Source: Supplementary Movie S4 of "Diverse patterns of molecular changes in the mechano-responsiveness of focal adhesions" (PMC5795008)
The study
The authors film four focal adhesion proteins at once in living rat embryonic fibroblasts (REF52) and ask how single focal adhesions respond when actomyosin contractility is blocked and restored.

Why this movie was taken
It is one of five movies (S1-S5) of compositional images, apparently one cell each. The cell expresses TDmKate2-zyxin, mCitrine-FAK, TDmTFP-vinculin and TDmTagBFP-paxillin, imaged by confocal microscopy. The ROCK inhibitor Y-27632 (100 µM) is added and washed out, twice; the top-right label gives the treatment stage. Colours are not fluorescence: each pixel is coloured by which of seven compositional signatures (relative levels of the four proteins) it was assigned to. Black pixels were below threshold. The text available does not say which colour is which signature. Single panel; clock from 00:00 to 02:30 hrs, 76 frames, one every 2 min. Scale bar length not stated for the movie (10 µm in the related figure).

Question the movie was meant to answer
How are the compositional signatures distributed across the cell, and does their location or abundance change with each addition and washout?

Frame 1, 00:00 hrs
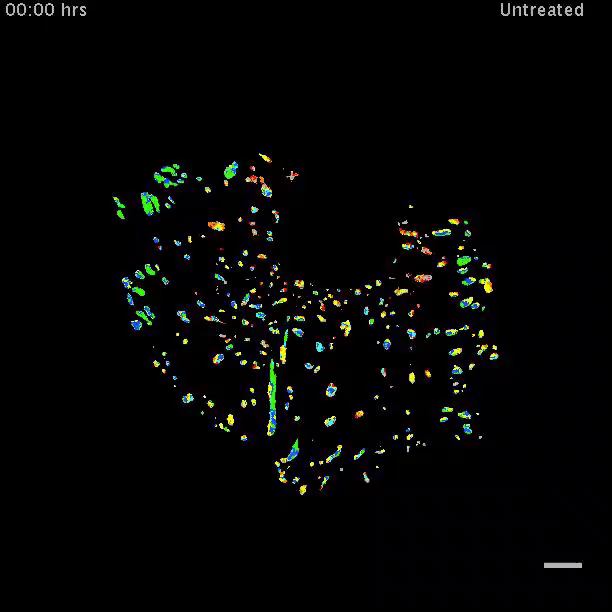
This fibroblast grips its substrate through focal adhesions, plaques where integrins bind matrix outside and couple to actin inside. From other work, paxillin and FAK sit near the integrin tails as scaffold and kinase, vinculin links talin to actin and reinforces under load, and zyxin accumulates higher up, where stress fibres insert, and is especially tension-sensitive. Myosin II pulls on these fibres, and ROCK sustains that pull by keeping myosin light chain phosphorylated. Y-27632 will remove much of this tension and washout should restore it, testing whether the proteins leave and return together or the plaque's composition shifts.

Untreated, the cell holds a couple of hundred separate adhesions, probably under normal contractile load. Larger plaques cluster in the outer lobes, and small ones line a concavity in the adhesion pattern between them. Only adhesions are shown, so this could be a concave cell edge or an adhesion-poor zone under the nucleus and cell body. Composition already varies with place: one signature fills much of the big plaques in one outer lobe and a very long interior adhesion, probably lying along a stress fibre, while others are commoner in plaques flanking the concavity. Most adhesions are mosaics, often with a core unlike the rim, so the four proteins are not uniformly mixed, although dim rim pixels are easier to misassign. Which protein dominates each signature cannot be read here.

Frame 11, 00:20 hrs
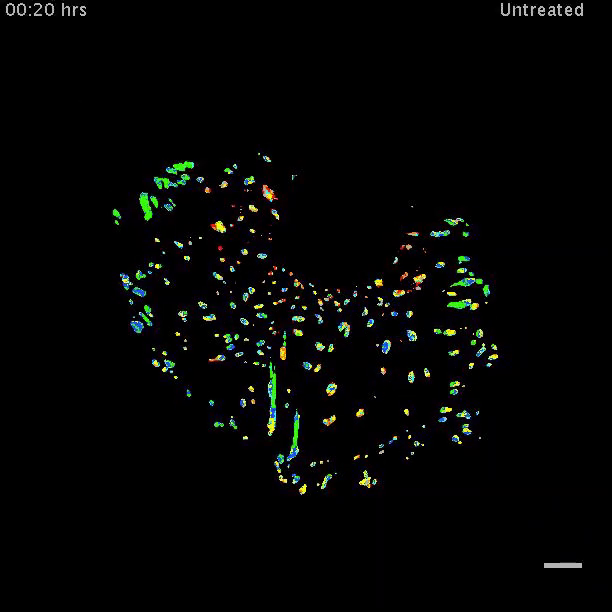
Still undrugged, the cell keeps its outermost adhesions in place while the rest remodel, probably under continuing myosin pull. Near the lower margin, one adhesion more than doubles its length by 00:20, from a short wedge to a thin streak, while its outer base stays nearly fixed. It first lengthens inward, then by about 00:14 joins a small plaque that already lay ahead of it. The new length carries the signature that fills the long interior adhesion, and the base keeps another. This polarity suggests material being added or drawn out along an inserting stress fibre. In bone cancer cells, zyxin and vinculin both extend past paxillin at the actin-facing end of adhesions, vinculin farthest (PMC7841166), so this signature may be rich in zyxin, vinculin or both, though that is a guess. The neighbouring long adhesion thins, and its outer tip shifts to a different signature.

The same signature also spreads through plaques of the lobe opposite the one it already dominated, where it nearly doubles its share and several plaques elongate inward, so it now marks both lobes. Adhesions flanking the concavity largely keep their distinct mix. Composition therefore drifts locally before any inhibitor, a baseline against which the drug response must be judged.

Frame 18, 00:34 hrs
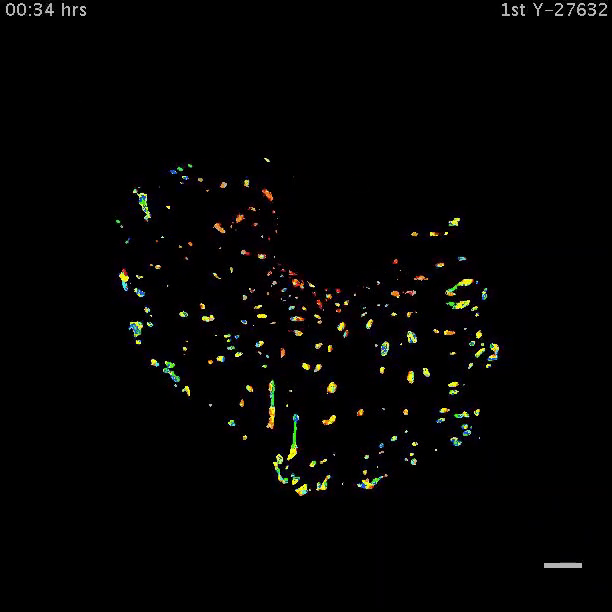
Within about four minutes of ROCK inhibition, the cell begins dismantling its adhesions and changing the composition of those that remain, while the outermost ones hardly move. Myosin light chain is probably being dephosphorylated, so fibres pull less on each plaque. The signature that filled both outer lobes loses about 60% of its area between 00:30 and 00:34, as lobe plaques shrink to fragments, vanish or become mosaics. The signature typical of plaque cores falls just as fast, while one commoner at rims and outer bases expands slightly, so plaques are being converted as well as lost. The long interior adhesion shortens from its actin-facing end as its outer base changes composition; its shorter neighbour still keeps the signature along its shaft. The speed fits the zyxin guess better than vinculin: in Y-27632-treated HeLa cells zyxin left adhesions in 7-8 minutes, paxillin in about 16, and FAK and vinculin in 25-28 (PMC3767655).

Interior plaques often persist in place with their mixed cores replaced by a more uniform signature, so composition can change without disassembly. Adhesions flanking the concavity converge on a different mix, so position still matters. Some of this drift was already visible at 00:28, before the drug label, so not all of it is a drug response.

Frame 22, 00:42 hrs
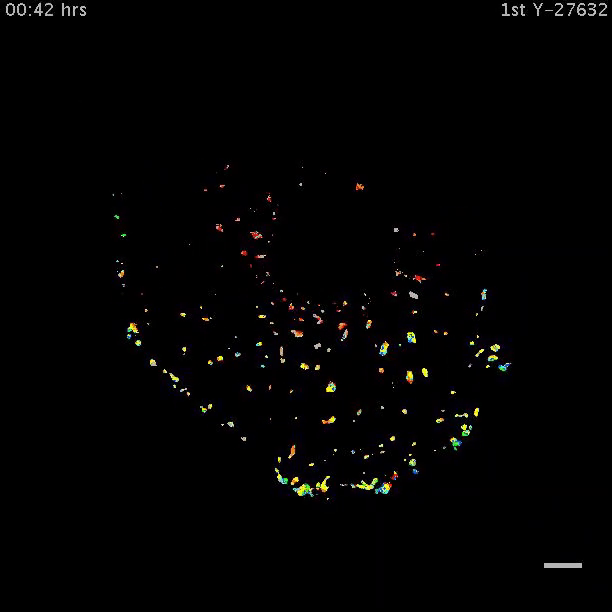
Adhesion loss now spreads from the lobes to the fibre-associated plaques, as expected if stress fibres keep losing myosin pull; total adhesion area is less than half its pre-drug value by 00:42. The two long interior adhesions erode mainly from their actin-facing ends. The longer one breaks up by 00:38 and is essentially gone by 00:40. Its shorter neighbour loses its shaft over the same minutes but keeps a stub at its fixed outer base to 00:42, now with another signature. There the actin-associated shaft fails before the base, supporting tension dependence but not identifying zyxin. The outer lobes lose most of their plaques, whereas several compact central plaques persist, so drug sensitivity differs between adhesions.

The cell also builds adhesions. Along the lower margin, a patch carrying the signature typical of the concavity appears at 00:36 and grows until 00:40, then shrinks as a mixed plaque forms beside it. Such young adhesions may form under Rac-driven protrusions, which elsewhere assemble with little myosin force. Another small patch appears across the concavity; without an outline, it cannot show whether an edge has advanced there. Near the concavity, some surviving plaques adopt a previously scarce signature, so composition still shifts with position.

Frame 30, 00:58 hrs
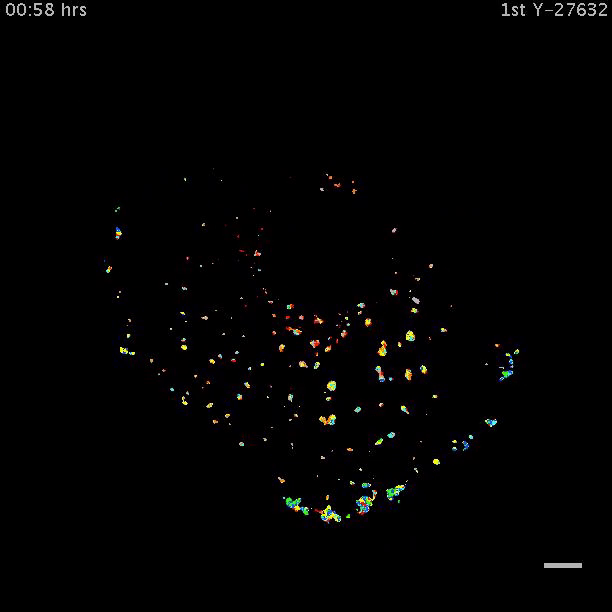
With contractility still blocked, the cell shifts from mainly losing adhesions to rebuilding them at its edge, and total adhesion area stops falling. At the lower margin, old plaques break up while new ones form farther out: two outward-pointing adhesions are clear by 00:48, and by 00:58 broader clusters occupy this advanced front. The flank beside it loses its small plaques and gains others farther out, so the edge is probably spreading, perhaps through Rac- and Arp2/3-driven actin growth, which needs little ROCK activity. These edge adhesions are finely mixed, and the signature that collapsed in the lobes increases severalfold within them by 00:58 while it stays rare in the interior. It therefore does not simply report ROCK-driven tension. In drugged HeLa cells, new edge adhesions largely lacked zyxin (PMC3767655), which weakens a simple zyxin reading.

On the flank, one small plaque opens into a ring by 00:50 and breaks apart by 00:58, resembling a podosome-type ring or an outward-moving adhesion, though neither is shown. Several compact central plaques hold position, and a new one grows among them, so low tension does not dismantle every adhesion. The plaques flanking the concavity, especially on one side, mostly fade after 00:44.

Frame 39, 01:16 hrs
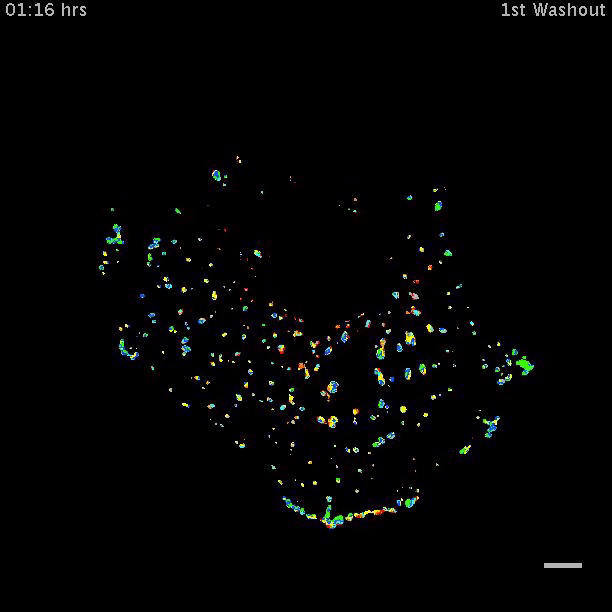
Within minutes of inhibitor removal, the cell reinforces its adhesions, probably because ROCK activity returns and myosin II pulls on the fibres again. Central plaques that survived the block stay in place, but between 01:04 and 01:08 their fairly uniform signature gives way to cores unlike their rims. The inhibitor had erased such mixed cores, so composition is at least partly reversible without rebuilding the plaque. By 01:08 one outer lobe assembles a large plaque filled with the signature lost first from the lobes under the inhibitor. The opposite lobe roughly doubles its number of adhesions by 01:16, and these gain the core-type signature before the lobe signature begins to return. That order suggests the proteins rejoin in stages.

At the lower margin, separate clusters coalesce into a thin edge-parallel band by 01:04, a change already starting at 01:00 under the inhibitor. An adhesion then extends inward from the band by 01:16, possibly along a newly loaded stress fibre. The band's two halves keep different signatures, so composition still varies locally. The signature lining the concavity recedes. Recovery remains incomplete: adhesion area is still about 70% of its value just before the drug, and the long fibre-associated plaques have not returned.

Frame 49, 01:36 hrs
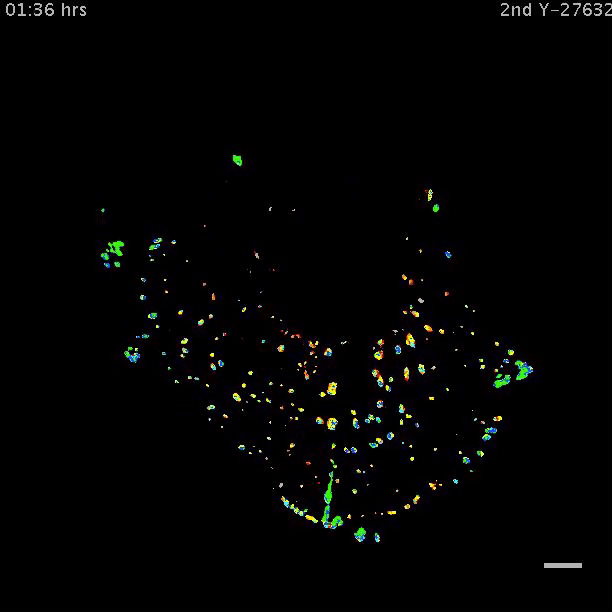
As contraction recovers, the cell builds a new long adhesion, probably along a fibre under restored myosin pull. From a fixed base on the lower-margin band it grows inward, more than doubling its length between 01:16 and 01:30, fastest around 01:22, then holds. Its shaft carries the signature lost first from the lobes under the inhibitor, which also expands in the outer lobes, strengthening its link to contractility. Half of the band meanwhile breaks into separate adhesions, and a plaque appears beyond it by 01:24, suggesting the edge still advances.

By 01:36, just after ROCK is blocked again, the shaft thins and fragments at its actin-facing end, as in the first round. Central plaques stay put but lose many of their distinct cores, and small interior adhesions become sparser, so the composition response repeats. The lobes still show the contractility-linked signature, but across the cell it has lost about a quarter of its area within two minutes of the drug label, against about a third at the same delay in the first round, so the lobes are following the same course. One lateral cluster, however, had begun losing it by 01:30, before the drug, so local turnover contributes.

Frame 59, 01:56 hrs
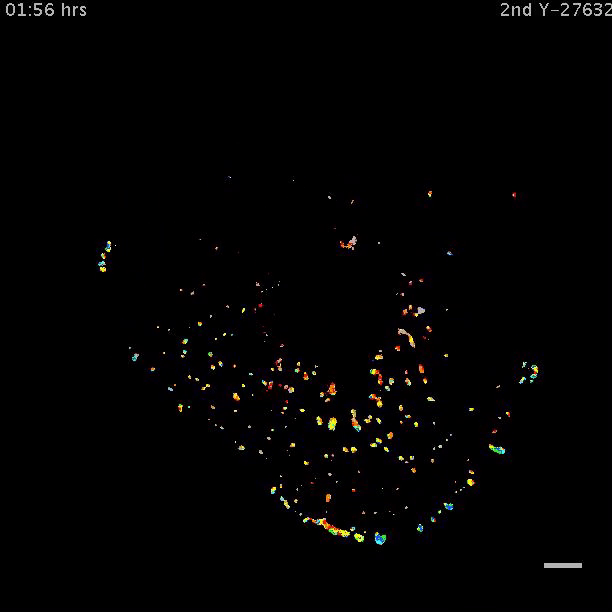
The renewed ROCK block now reaches the outer lobes. Their contractility-linked signature is mostly gone by 01:42, so its persistence at 01:36 was a short lag. One lobe falls to fragments, while the other loses its plaques more slowly, passing through mosaics. The new long adhesion loses its inner tip first. Its remaining shaft then passes through several signatures while shrinking, leaving a mid-shaft patch detached from the edge band by 01:56. That sequence suggests the proteins leave at different rates, probably as fibre tension falls.

Central plaques again hold position, but several, especially toward the concavity, shift to signatures that were minor there. The cell also rebuilds its edge as in the first block: the band thickens and changes composition, and flank adhesions form farther out, probably under protrusive actin growth. Some of these still carry the contractility-linked signature from 01:46 to 01:56, so it does not strictly require ROCK; local load or adhesion growth may also produce it.

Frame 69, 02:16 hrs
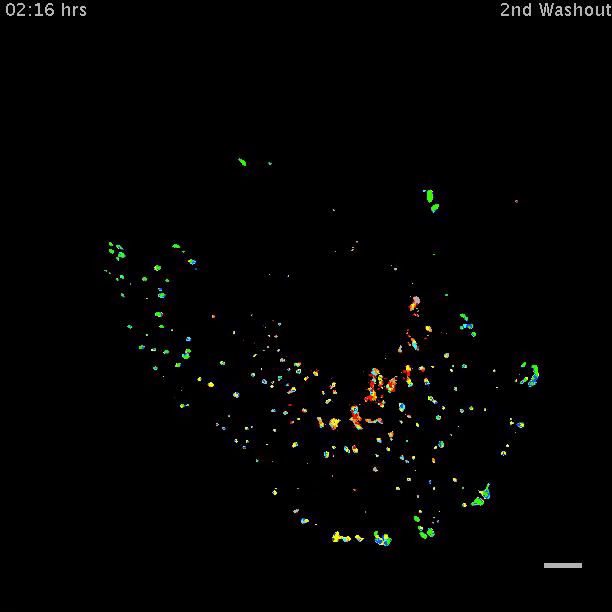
With the second inhibitor washout at 02:02, the cell restores its contractility-linked composition from the outside in, as expected if ROCK and myosin II reload the outer adhesions first. A flank plaque already gaining that signature at 02:00 enlarges by 02:06. Between 02:06 and 02:16, many small lobe adhesions and isolated plaques across the concavity acquire it too. Some lobe adhesions pass through another signature first, so the proteins probably rejoin in stages. Interior adhesions respond less than after the first washout: some gain small patches of other signatures, but the core signature stays near 1% of interior adhesion area, against about 9% at 01:30. Restored tension therefore does not impose one composition everywhere, or has not yet reached the interior.

The cell partly dismantles its edge band, losing the portion with the inhibitor-associated mix, and no long fibre-associated adhesion has returned.

Near the concavity, one central plaque starts swelling by 02:00, still under the inhibitor, extends an irregular arm along the concave side by 02:10, and breaks into clumps by 02:16, keeping the inhibitor-associated signatures. Its onset before washout argues against renewed pull as the trigger, and its branching growth does not resemble a fibre-aligned adhesion. A podosome-like assembly is possible, as is an Arp2/3-driven adhesive actin wave, which in other cells recruits zyxin, paxillin and vinculin and persists under myosin inhibition (PMC3206032); neither is proven.

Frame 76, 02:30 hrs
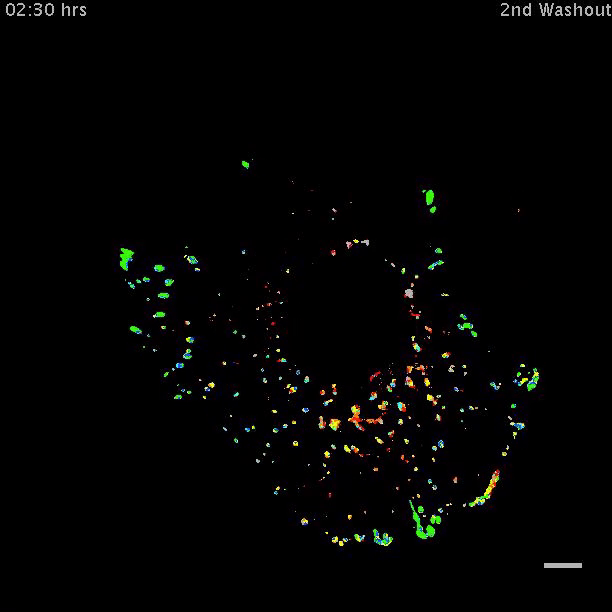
The cell carries its mechanical recovery further in its outer adhesions, probably because renewed myosin pull again helps them grow. Small adhesions at one outer lobe's tip merge by 02:20 into a growing plaque with the contractility-linked signature. Its centre shifts slightly inward by 02:30 while a neighbouring plaque stays put, through inward growth or sliding under load. Along the lower margin, an adhesion with that signature extends a thin inward streak by 02:24 and keeps it to 02:30. A fibre-like adhesion thus returns after this washout too, at a new site.

Recovery is not uniform. Total adhesion area reaches only about two thirds of its value just before the first drug, and the core signature stays scarce in interior plaques. A flank adhesion lengthens along the edge, but its signatures switch between 02:26 and 02:30, too briefly to tell turnover from measurement noise. The irregular central assembly has split in two: its upper clump compacts by 02:20 and then scatters into specks, while the lower part persists to 02:30 as a cross-shaped plaque with thin, broken side arms. Only part of it is therefore short-lived.

Small adhesions now ring the concavity on all sides, so it is probably an adhesion-poor zone under the nucleus or cell body.

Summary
Focal adhesions couple matrix-bound integrins to actin, and ROCK sustains the myosin II pull on that actin. Untreated (00:00-00:28), this fibroblast already remodelled: a fibre-like adhesion lengthened inward, carrying one signature that also filled outer plaques. Under the first Y-27632 block, that signature and the one typical of plaque cores collapsed together by 00:34; fibre-like adhesions failed mainly from the actin-facing end by 00:42, while many central plaques survived with altered composition. By 00:58 the cell was building adhesions at an advancing margin, probably through actin-driven protrusion, and these regained some of the lost signature despite the drug. Washout restored mixed cores in central plaques (01:04-01:08), the outer signature from 01:08 and a new inward-growing adhesion by 01:30. The second block, visible at 01:36, repeated the losses by 01:42-01:56. After washout at 02:02, the contractility-linked signature returned in outer plaques by 02:16, and a fibre-like adhesion formed at a new site by 02:24, but interior cores barely recovered. Adhesion composition thus follows contractility reversibly in outer plaques, probably as proteins exchange at different rates, but the cell rebuilds its adhesions in a new arrangement.

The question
Partly answered. Signatures are regional: one dominates outer plaques and fibre-like shafts, others are commoner in plaques around the adhesion-poor central zone, and many plaques are core-rim mosaics (00:00). Location and abundance both change, repeatedly. The outer signature covers about 17% of adhesion area at 00:28, 4% at 00:42, 21% at 01:30, 2% at 01:56 and 20% at 02:30, while total adhesion area roughly halves in each block and recovers partly. Its share falls and returns in the same way in the four companion movies, so this is not peculiar to one cell. In interior plaques the core signature falls from 12% to 1% or less, returns to 9% after the first washout, but reaches only about 2% after the second. However, signatures drifted before drug addition, and the outer signature also grew in edge adhesions under the drug (00:42-00:58), so it is not a pure tension readout. Without the signature key, the movie cannot say which proteins change. Zyxin leaves adhesions fastest in Y-27632-treated HeLa cells (PMC3767655), fitting the rapid collapse, but there new edge adhesions also lacked it, so zyxin loss remains a guess.

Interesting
1. The adhesion-poor zone shifts toward the advancing margin by roughly twice the scale bar between about 00:55 and 02:30, and is ringed by small adhesions at the end. It moves during both blocks and washouts. The nucleus may be following a front that advances despite ROCK inhibition. Moderately sure of the shift, unsure of its cause. Test: film nucleus and membrane markers, with and without Rac or Arp2/3 inhibition.

2. After the second washout, the outer and perinuclear regions look more distinct than at 00:00: outer plaques are more uniformly contractility-linked, and central ones keep inhibitor-associated signatures without their cores. Three of four companion cells also end with less core signature than before the first drug. Tension may return unevenly, or repeated blocks may leave a memory; unequal bleaching could mimic this. Low confidence in the cause. Test: traction force microscopy with vehicle-only controls imaged equally long.

3. A central plaque begins to swell by 02:00, still under the inhibitor, branches by 02:10, then splits; one part scatters and the other persists to 02:30, both keeping inhibitor-associated signatures. It could be a podosome-like or fibrillar assembly, or an adhesive actin wave. The event is clear; its identity is not. Test: label actin, Arp3, cortactin, Tks5 and tensin, and assay local matrix degradation.

